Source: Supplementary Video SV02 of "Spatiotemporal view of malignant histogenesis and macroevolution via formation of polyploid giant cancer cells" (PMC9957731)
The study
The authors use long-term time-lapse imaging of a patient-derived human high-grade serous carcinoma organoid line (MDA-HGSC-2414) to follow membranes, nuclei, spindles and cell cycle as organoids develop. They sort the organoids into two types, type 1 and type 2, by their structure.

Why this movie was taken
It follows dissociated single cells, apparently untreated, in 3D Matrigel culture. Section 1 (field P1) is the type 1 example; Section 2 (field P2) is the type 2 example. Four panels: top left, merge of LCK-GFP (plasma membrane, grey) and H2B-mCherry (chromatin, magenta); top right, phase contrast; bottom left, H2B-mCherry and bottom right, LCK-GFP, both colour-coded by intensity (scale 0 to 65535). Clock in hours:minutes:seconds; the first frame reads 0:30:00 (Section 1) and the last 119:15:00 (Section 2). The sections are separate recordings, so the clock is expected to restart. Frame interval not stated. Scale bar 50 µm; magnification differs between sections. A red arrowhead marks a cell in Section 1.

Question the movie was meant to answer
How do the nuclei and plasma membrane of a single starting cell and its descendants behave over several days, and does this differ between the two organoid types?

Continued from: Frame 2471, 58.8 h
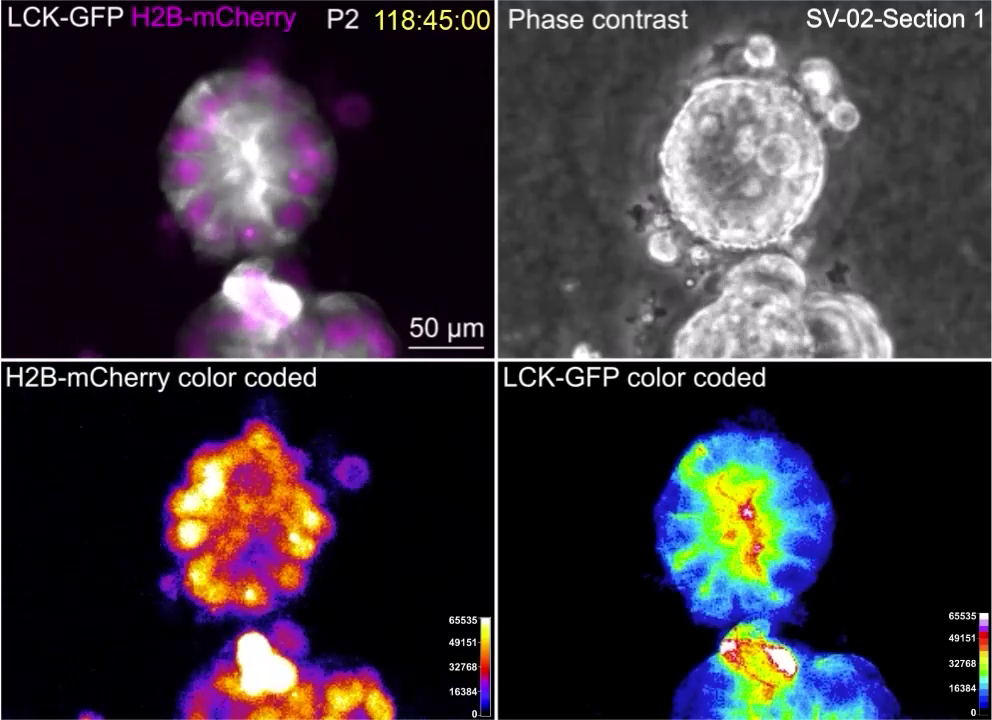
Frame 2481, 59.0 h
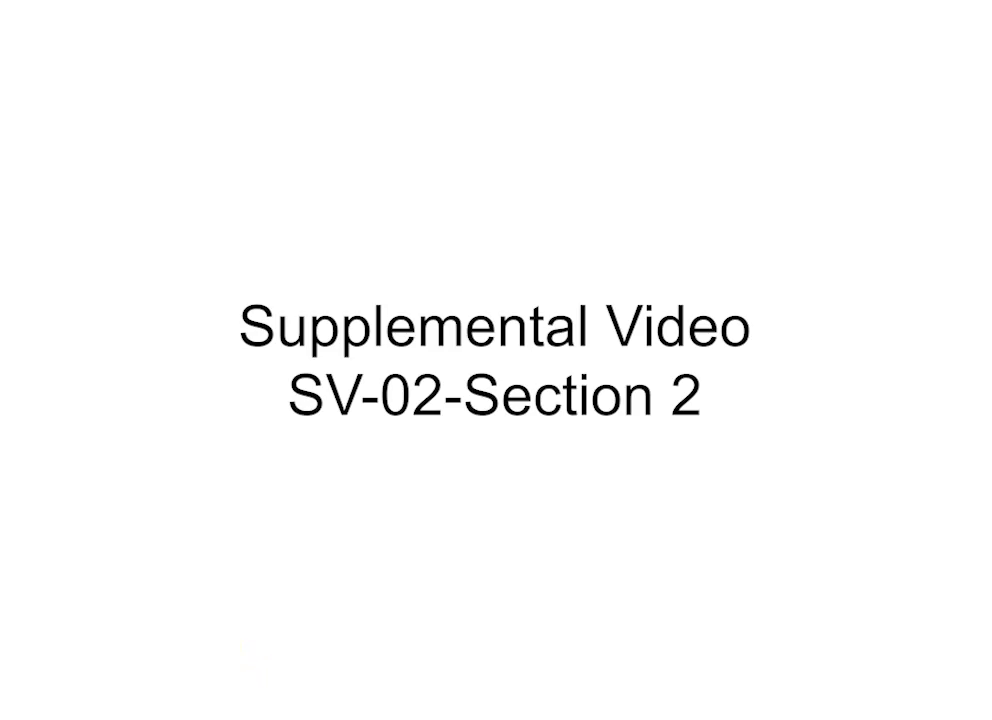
The type 1 organoid ends its record as a cohesive rosette, still without a proven open lumen. In its last hour, to 119:45, LCK-GFP partitions keep fanning from the core to the surface, but the central seam becomes less continuous, with its strongest signal in two foci. A shared, folded central surface still fits, though the continuous seam in the previous note was short-lived or depended on focus.

A compact H2B-rich body now shows just beside the core. In other epithelia, nuclei move apically and round up for mitosis, but one frame with no visible plate cannot separate that from a condensed dying nucleus or one coming into focus. The older basal H2B speck persists, again favouring pyknosis, and the neighbour's high-expressing cap stays attached.

The title card now introduces Section 2, supporting the reading that P2 in Section 1 was a second imaging period. No type 2 cells are visible yet, so the comparison cannot begin.

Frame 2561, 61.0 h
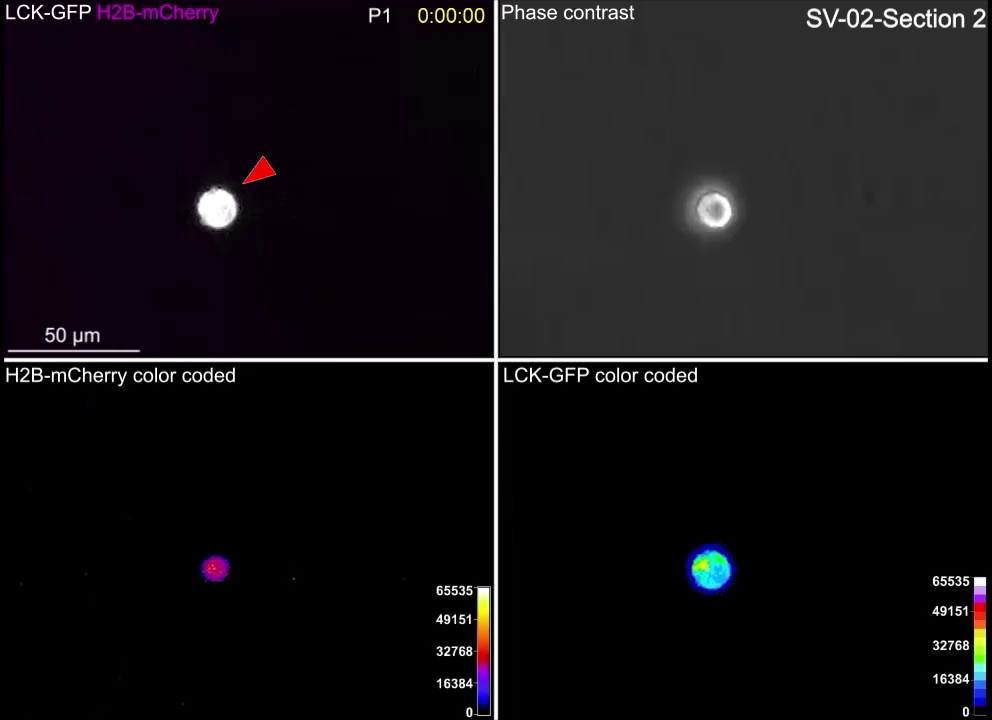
The type 2 recording starts with an isolated founder, newly deprived of cell-cell contacts and not yet visibly spreading into or pulling on the Matrigel. At 0:00 the marked cell is smooth and round, about 15 µm across, and its refractile rim fits an intact, viable cell, though only later growth can prove viability. One compact, roughly central H2B profile about 10 µm wide, with no plate or paired chromatin masses, suggests interphase.

LCK-GFP covers the whole cell, probably because membrane above and below focus adds to internal pools. A modest off-centre enrichment could be Golgi, recycling endosomes or folded surface; like the type 1 founder's patch, it does not establish polarity. No other cell is visible nearby, so descendants should be easier to assign to one founder.

The P1 label here confirms that P1 and P2 mark recording periods within each section, not organoid types. Nothing yet distinguishes type 2 behaviour.

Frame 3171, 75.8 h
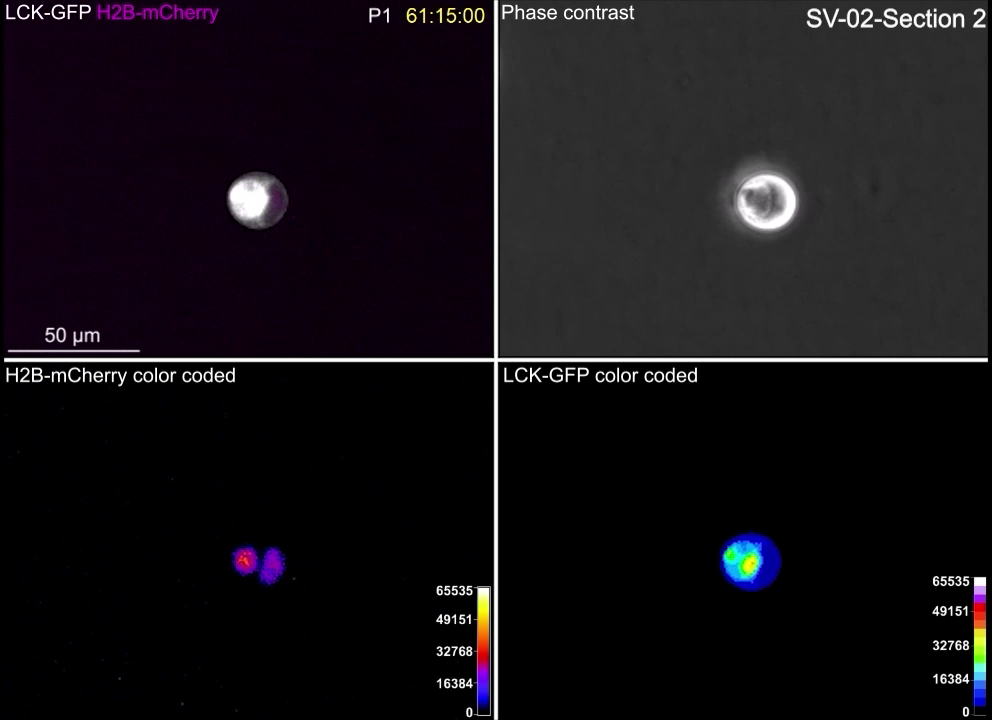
The type 2 founder has survived isolation, changed shape as a single cell, and then divided once. It keeps one nucleus to 33:30. From about 20 h LCK-GFP gathers at one side, and by 24–33 h a second lobe without H2B projects beyond this membrane-rich band. One nucleus throughout makes this a polarised bleb or protrusion, not a daughter, and the bright band is not a daughter-daughter contact. At 34:15 the lobe is withdrawn and the cell is smooth and round; by 35:15 its LCK-GFP is spread more evenly and its H2B is compact, as in mitotic rounding, and two nuclei lie side by side at 36:00. No plate is resolved.

The axis between the two nuclei then turns repeatedly, so the daughters rotate or rearrange. By 56–61 h they differ: an LCK-GFP-rich cell with a compact nucleus is set into a paler territory whose nucleus is flattened along its edge, with a phase-visible curved boundary inside one smooth outline. The pale side contains a nucleus, so it is a cell, not a lumen. It may be wrapping around its sister; in cell-in-cell structures made by entosis the outer nucleus is crescent-shaped [PMC10907354]. One cell lying over the other could look similar.

Width rises from about 15 to 23 µm. This founder divided at about 35 h, against 17.5 h in type 1, which hints at slower proliferation, but one founder per type cannot establish that.

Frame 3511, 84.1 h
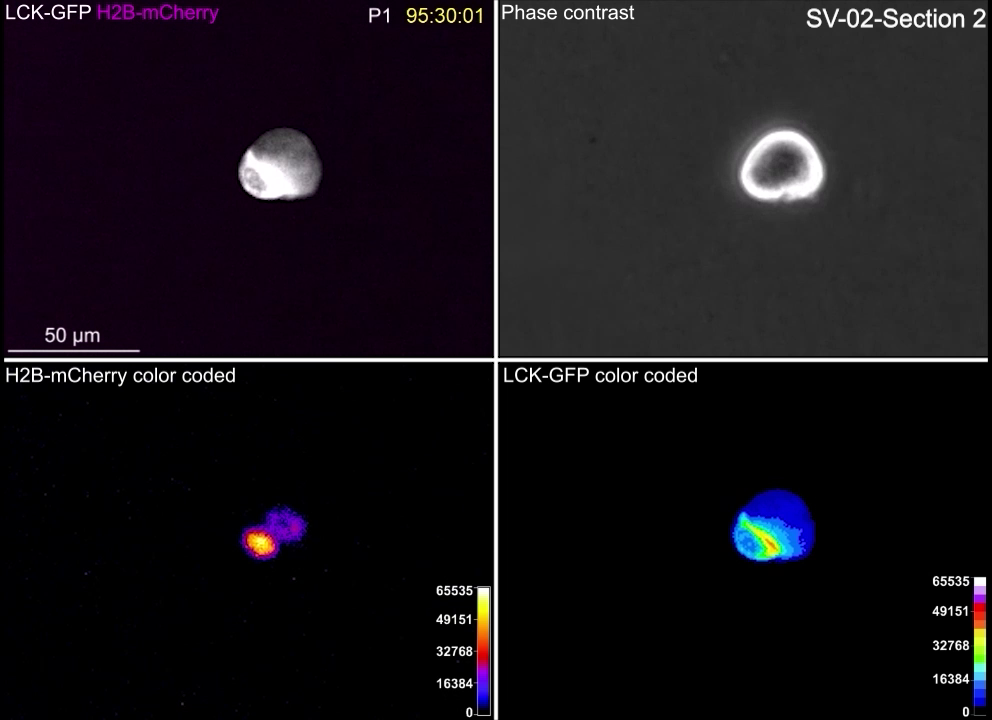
The type 2 cells are moving in and out of one another and have probably divided again. Between 62 and 65 h the pale cell's nucleus becomes lobed, draws into a bright bar beside the richer nucleus at 63:00, and two dim profiles flank the richer one at 65:00. Division of the pale cell fits, though 64:00 shows only one merged shape; the dim pair then overlaps again, so it is unclear whether cytokinesis followed.

The LCK-GFP-rich cell is cupped by the pale one at 61–64 h, partly emerges as a second lobe at 65:00, is cupped again, and stretches the structure into a dumbbell at 71–72 h with nuclei toward opposite ends. From 73 h it again sits as a sharply outlined compartment in the pale cell's concavity, with the dim nucleus flattened or curved against it. Repeated embedding and escape fits a live cell-in-cell arrangement, as in entosis, where inner cells can leave alive [PMC10907354]. Two cells rolling over each other remain possible without optical sections.

The outline widens from about 23 to 31 µm. At 90 h an LCK-GFP-poor hole coincides with the dim nucleus, so the pale side is a low-expressing cell, not a lumen. The rich cell's nucleus stays round and bright from 73 to 95 h, arguing against ordinary mitosis; H2B accumulation or focus could explain it. A small bleb on that cell at 66–72 h shrinks afterward.

By 95:30 LCK-GFP forms a band between the nuclei, fitting a contact seen edge-on, but not establishing an apical domain.

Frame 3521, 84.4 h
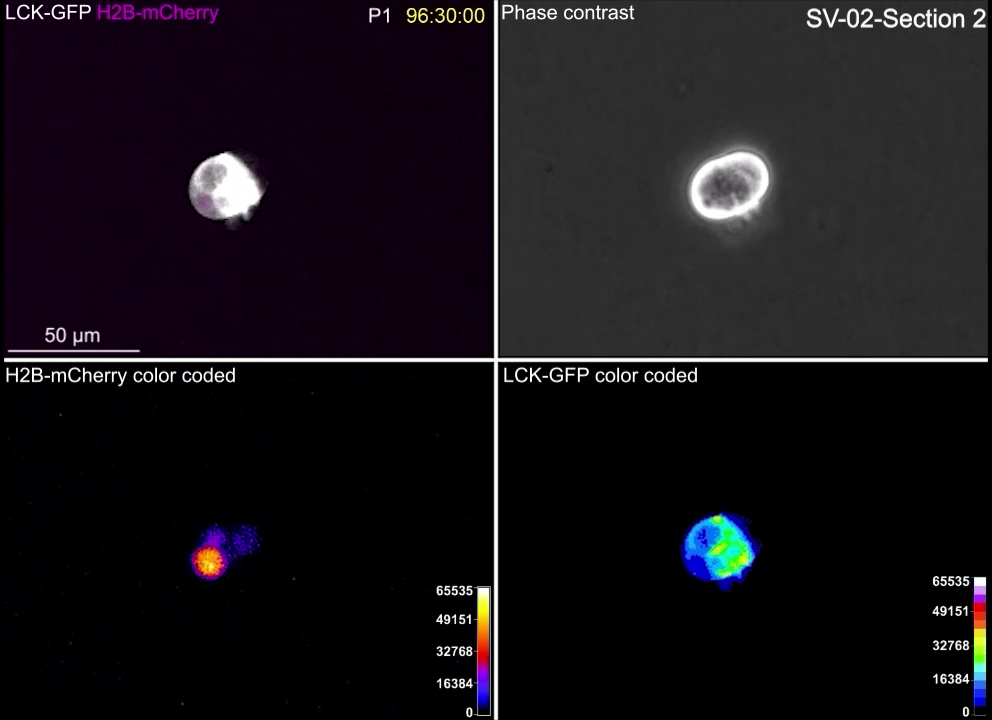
The type 2 structure presents a different face within an hour and now shows three separate nuclei: one H2B-rich and two dim, about 12 µm apart. Two dim profiles had already appeared beside the rich nucleus at 65 and 72 h, so rotation exposing an existing pair is more likely than a new, unseen division.

The pairing of reporters also changes. The H2B-rich nucleus now lies in an LCK-GFP-poor sector, one dim nucleus fills a separate LCK-poor hole, and the other lies in the LCK-rich side. The edge-on band breaks into weaker patches, arguing against a fixed apical domain. Small LCK-positive blebs and rounded bodies now fringe the rich side, suggesting cortical blebbing or early shedding, while the intact, slightly smaller outline argues against growth.

The whole field shifts too, and type 1 also jumped near 96 h, so handling or refocusing around day 4 probably turned or tilted both organoids.

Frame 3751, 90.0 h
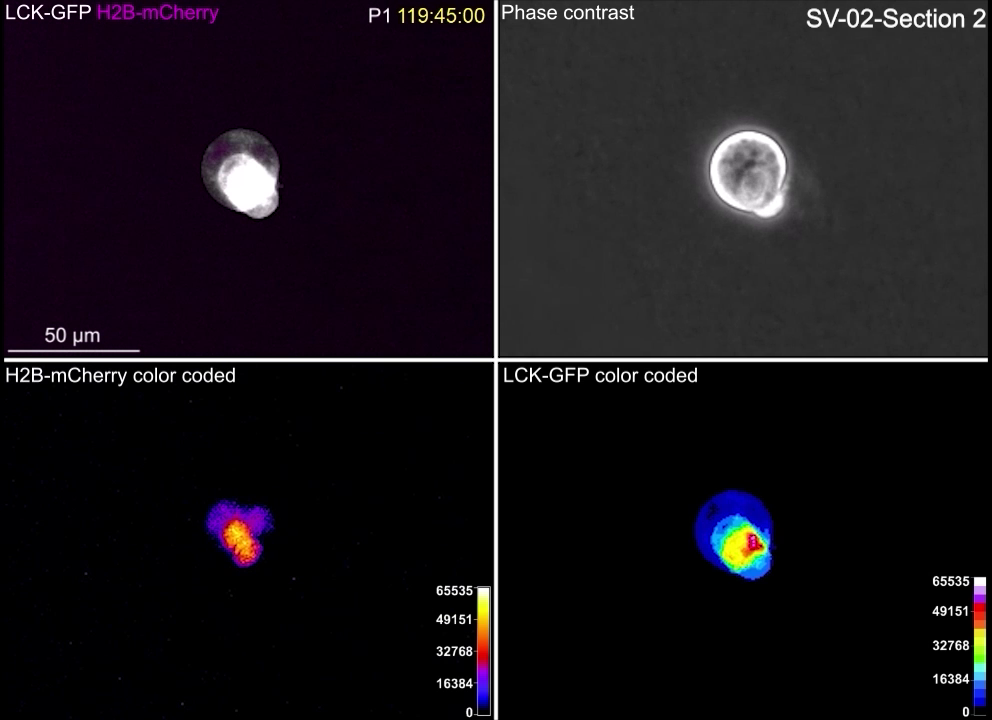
The type 2 descendants keep an unequal, one-sided structure, and the LCK-GFP-rich cell now divides. By 100 h the H2B-rich nucleus lies in a round LCK-GFP-rich cell, capped by a paler domain containing two dim nuclei, one of which fills the dark LCK-poor hole. The LCK-poor sector seen around the rich nucleus at 96:30 was therefore probably an orientation effect. This holds until 108 h, with the pale cap still fitted around the rich cell.

At 109:00 that cell becomes smoothly spherical, its LCK-GFP loses its bright corner and spreads evenly, and its H2B turns compact and irregular, as in mitosis. By 110:45 two bright nuclei lie in line and a phase-bright bud has appeared at the cell's edge. No plate is resolved, but rounding, membrane dispersal and nuclear doubling within two hours make division likely, giving about four nuclei.

Both daughters share the LCK-rich domain to 119:45, one pointing toward the bud, which could be a displaced daughter or a bleb of the newly divided cell. LCK-GFP regathers near the bud's neck, perhaps in folded or apposed membranes.

With about four nuclei and an eccentric LCK-GFP focus, this structure contrasts with type 1's six or seven nuclei around a central core at this age.

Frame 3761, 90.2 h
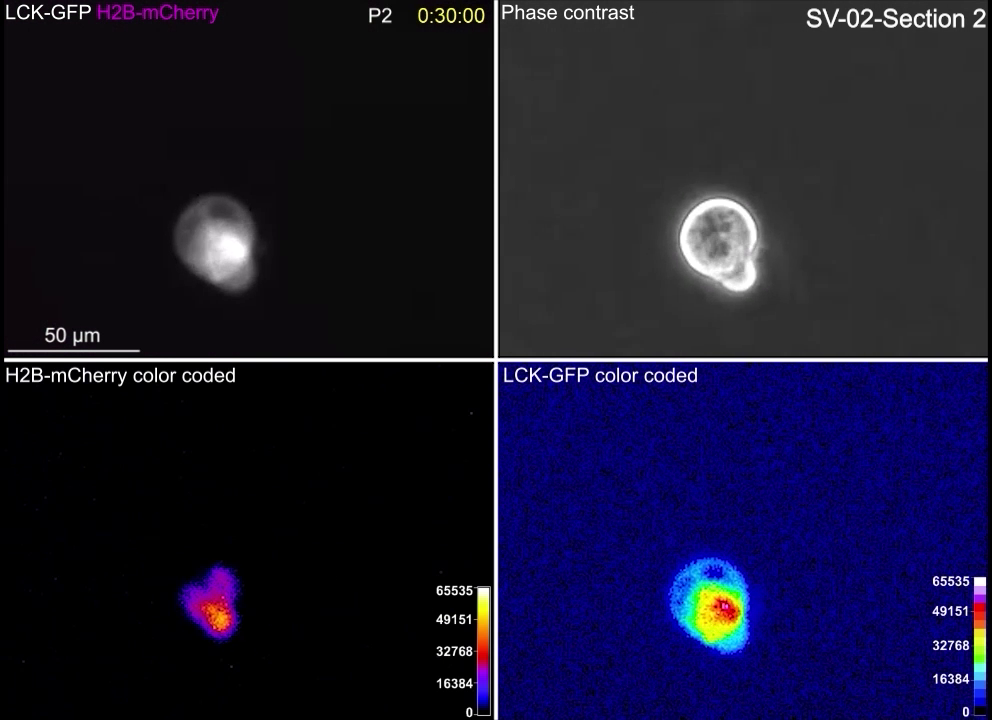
The type 2 structure keeps its one-sided organisation across the restart of the clock. The same budded outline, about 30–35 µm wide, identifies it as the same organoid in a second recording period, after a gap of unknown length but apparently little net growth. LCK-GFP remains concentrated off-centre near the bud's neck, so this membrane-rich region is more than momentary, though folded contacts in high-expressing cells explain it as well as an apical site would. Raised LCK-GFP background prevents comparing absolute levels.

The nuclei have shifted relative to the bud: the dim pair now sits above and beside the H2B-rich profile, and the LCK-poor hole overlaps the upper one, again favouring a nucleus over a lumen. The two bright H2B lobes now form one broad profile, as overlapping sisters would after turning. The bud persists with a clear neck but little H2B of its own, so it could be a bleb, or a daughter whose nucleus lies behind the neck or out of focus.

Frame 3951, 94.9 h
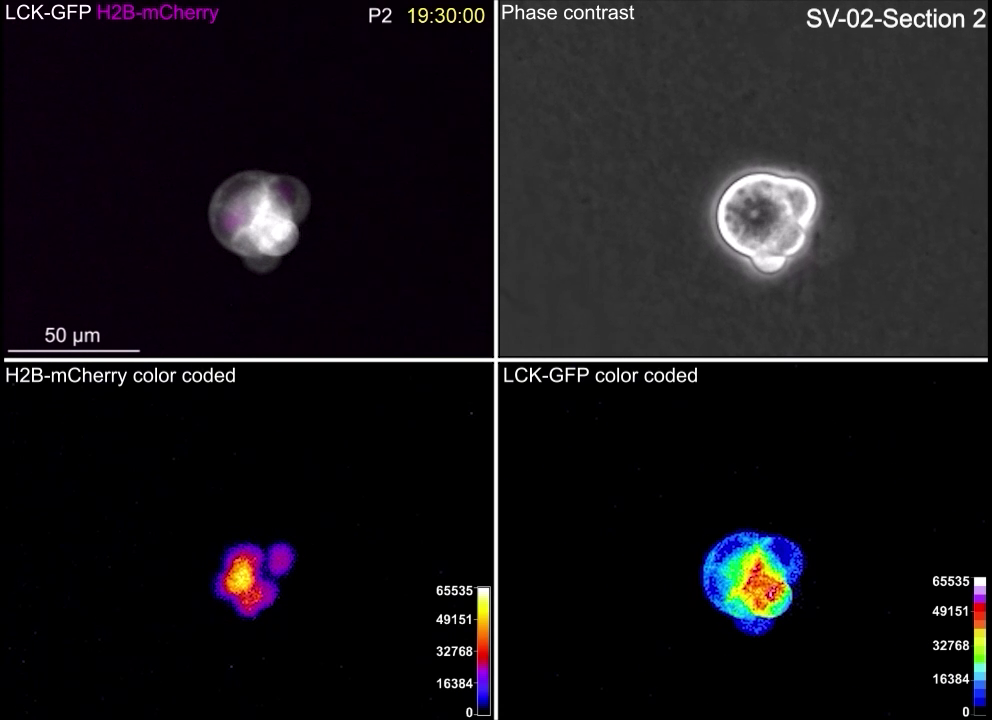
The type 2 descendants pass through a burst of rearrangement and probable division, and emerge as a lobed, partitioned structure. One-sided organisation holds to 7:45. At 8:30 a separate H2B body lies inside the bud, so the bud is more likely a displaced cell than a bleb. At the same time LCK-GFP fills much of the main body more evenly, and by 9:30 the bud is drawn back into a smooth oval, the membrane-rich focus is largely dispersed, and H2B is scattered as one large and several small compact bodies around a phase-visible inner sphere. Mitosis, perhaps multipolar, fits this dispersal; condensed dying nuclei are less likely because no fragments remain afterward. No plate or spindle is resolved.

From 10:30 LCK-GFP lines divide the interior, outlining a rounded rich cell set into the paler body, and by 18 h the membrane-rich focus is rebuilt as an off-centre star. By 17:30–19:30 one surface lobe holds its own dim nucleus, so it is probably a cell, whereas another shows no H2B and could be a bleb. A pale territory with dim nuclei still wraps the rich cells.

The structure widens from about 31–35 to 39 µm, partly by lobe formation.

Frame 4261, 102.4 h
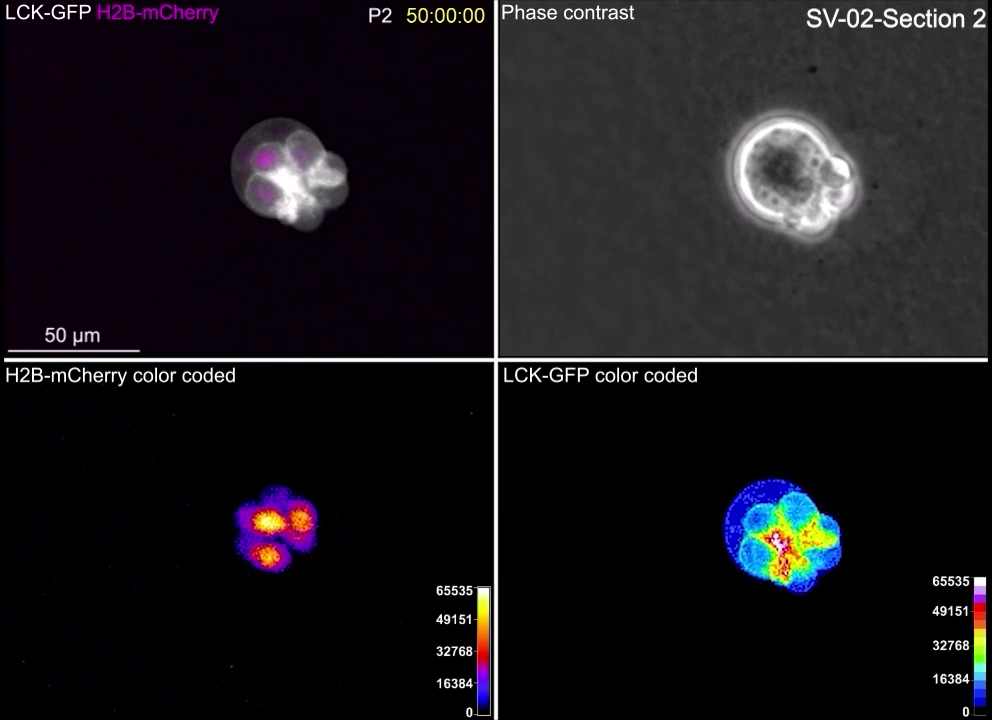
The type 2 descendants have become a more clearly multicellular cluster, packed against one large, pale dome, and one division is caught directly. The H2B-rich cell beside the membrane hub rounds up, its LCK-GFP evens out, and at 36:30 a bright metaphase plate lies across it; by 37:30 two nuclei flank the hub and by about 39 h each fills its own LCK-GFP-outlined compartment. The hub blurs again at 42–44 h as nuclei rearrange, so another division is possible. About five or six H2B profiles are distinct at 40 h. By 50 h the three brightest nuclei fill LCK-poor, membrane-outlined compartments, so these are cells, not lumens.

The LCK-GFP hub saturates from about 23–29 h and sends arms between those cells. It stays off-centre, fitting folded contacts or an early apical site. The dome, weak in both reporters but overlapping dim nuclei, is probably one or more low-expressing cells; the sharply outlined inner cells sit within its contour, as they would if it partly enclosed them, though overlap in depth could look the same.

Rounded outer lobes persist for many hours, some without detectable H2B, which makes short-lived cortical blebs unlikely for them. Width rises only from about 39 to 45 µm; type 1 was near 95 µm at a similar clock time.

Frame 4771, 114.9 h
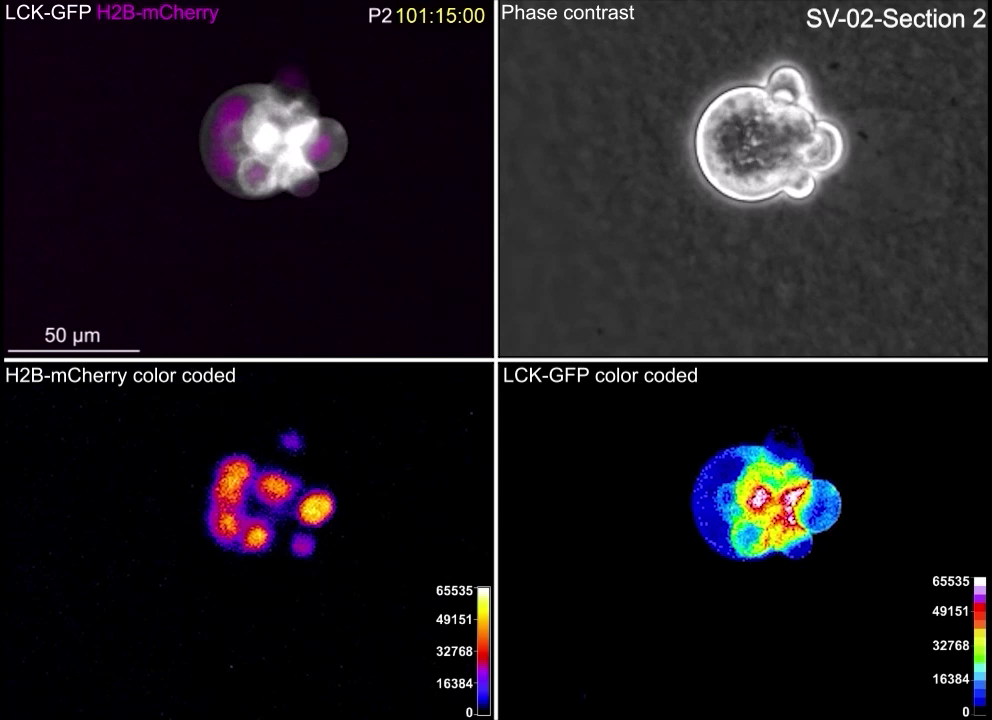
The type 2 descendants keep multiplying but stay a lobed cluster instead of closing into a rosette. Several divisions show. Condensed chromatin appears near an outer lobe at 59:00. At 75–78 h the dome itself changes: LCK-GFP spreads across it, a large, branched, H2B-bright mass forms at 76:00, breaks into several bodies at 77:00, and by 78:00 separate nuclei are spread out and the dome is pale again. A large or multinucleate low-LCK-GFP cell going through mitosis, perhaps multipolar, fits this best. A narrow plate in a rounded rich cell at 92:15 resolves by 93:15.

H2B profiles rise from about five or six to at least eight by 101:15, while overall width grows only from about 45 to 56 µm. Type 1 was about 110 µm wide at a similar clock time.

The outer lobes are mostly cells: two hold distinct nuclei by 61–76 h, and all three hold H2B at 101 h. Thin LCK-GFP lines separate a lobe from the dome from about 61 to 94 h. By 101 h the lobes round up behind clear necks, suggesting weakened adhesion or early extrusion.

From about 83 h the dome's dim nuclei line its outer rim as an arc, and no partition is resolved between them, while a ring-shaped LCK-GFP compartment with its own nucleus lies on its inner side. A multinucleate outer cell partly enclosing others is therefore plausible, though faint membranes could be missed. The LCK-GFP hub shifts and splits among the richer cells, without an open lumen.

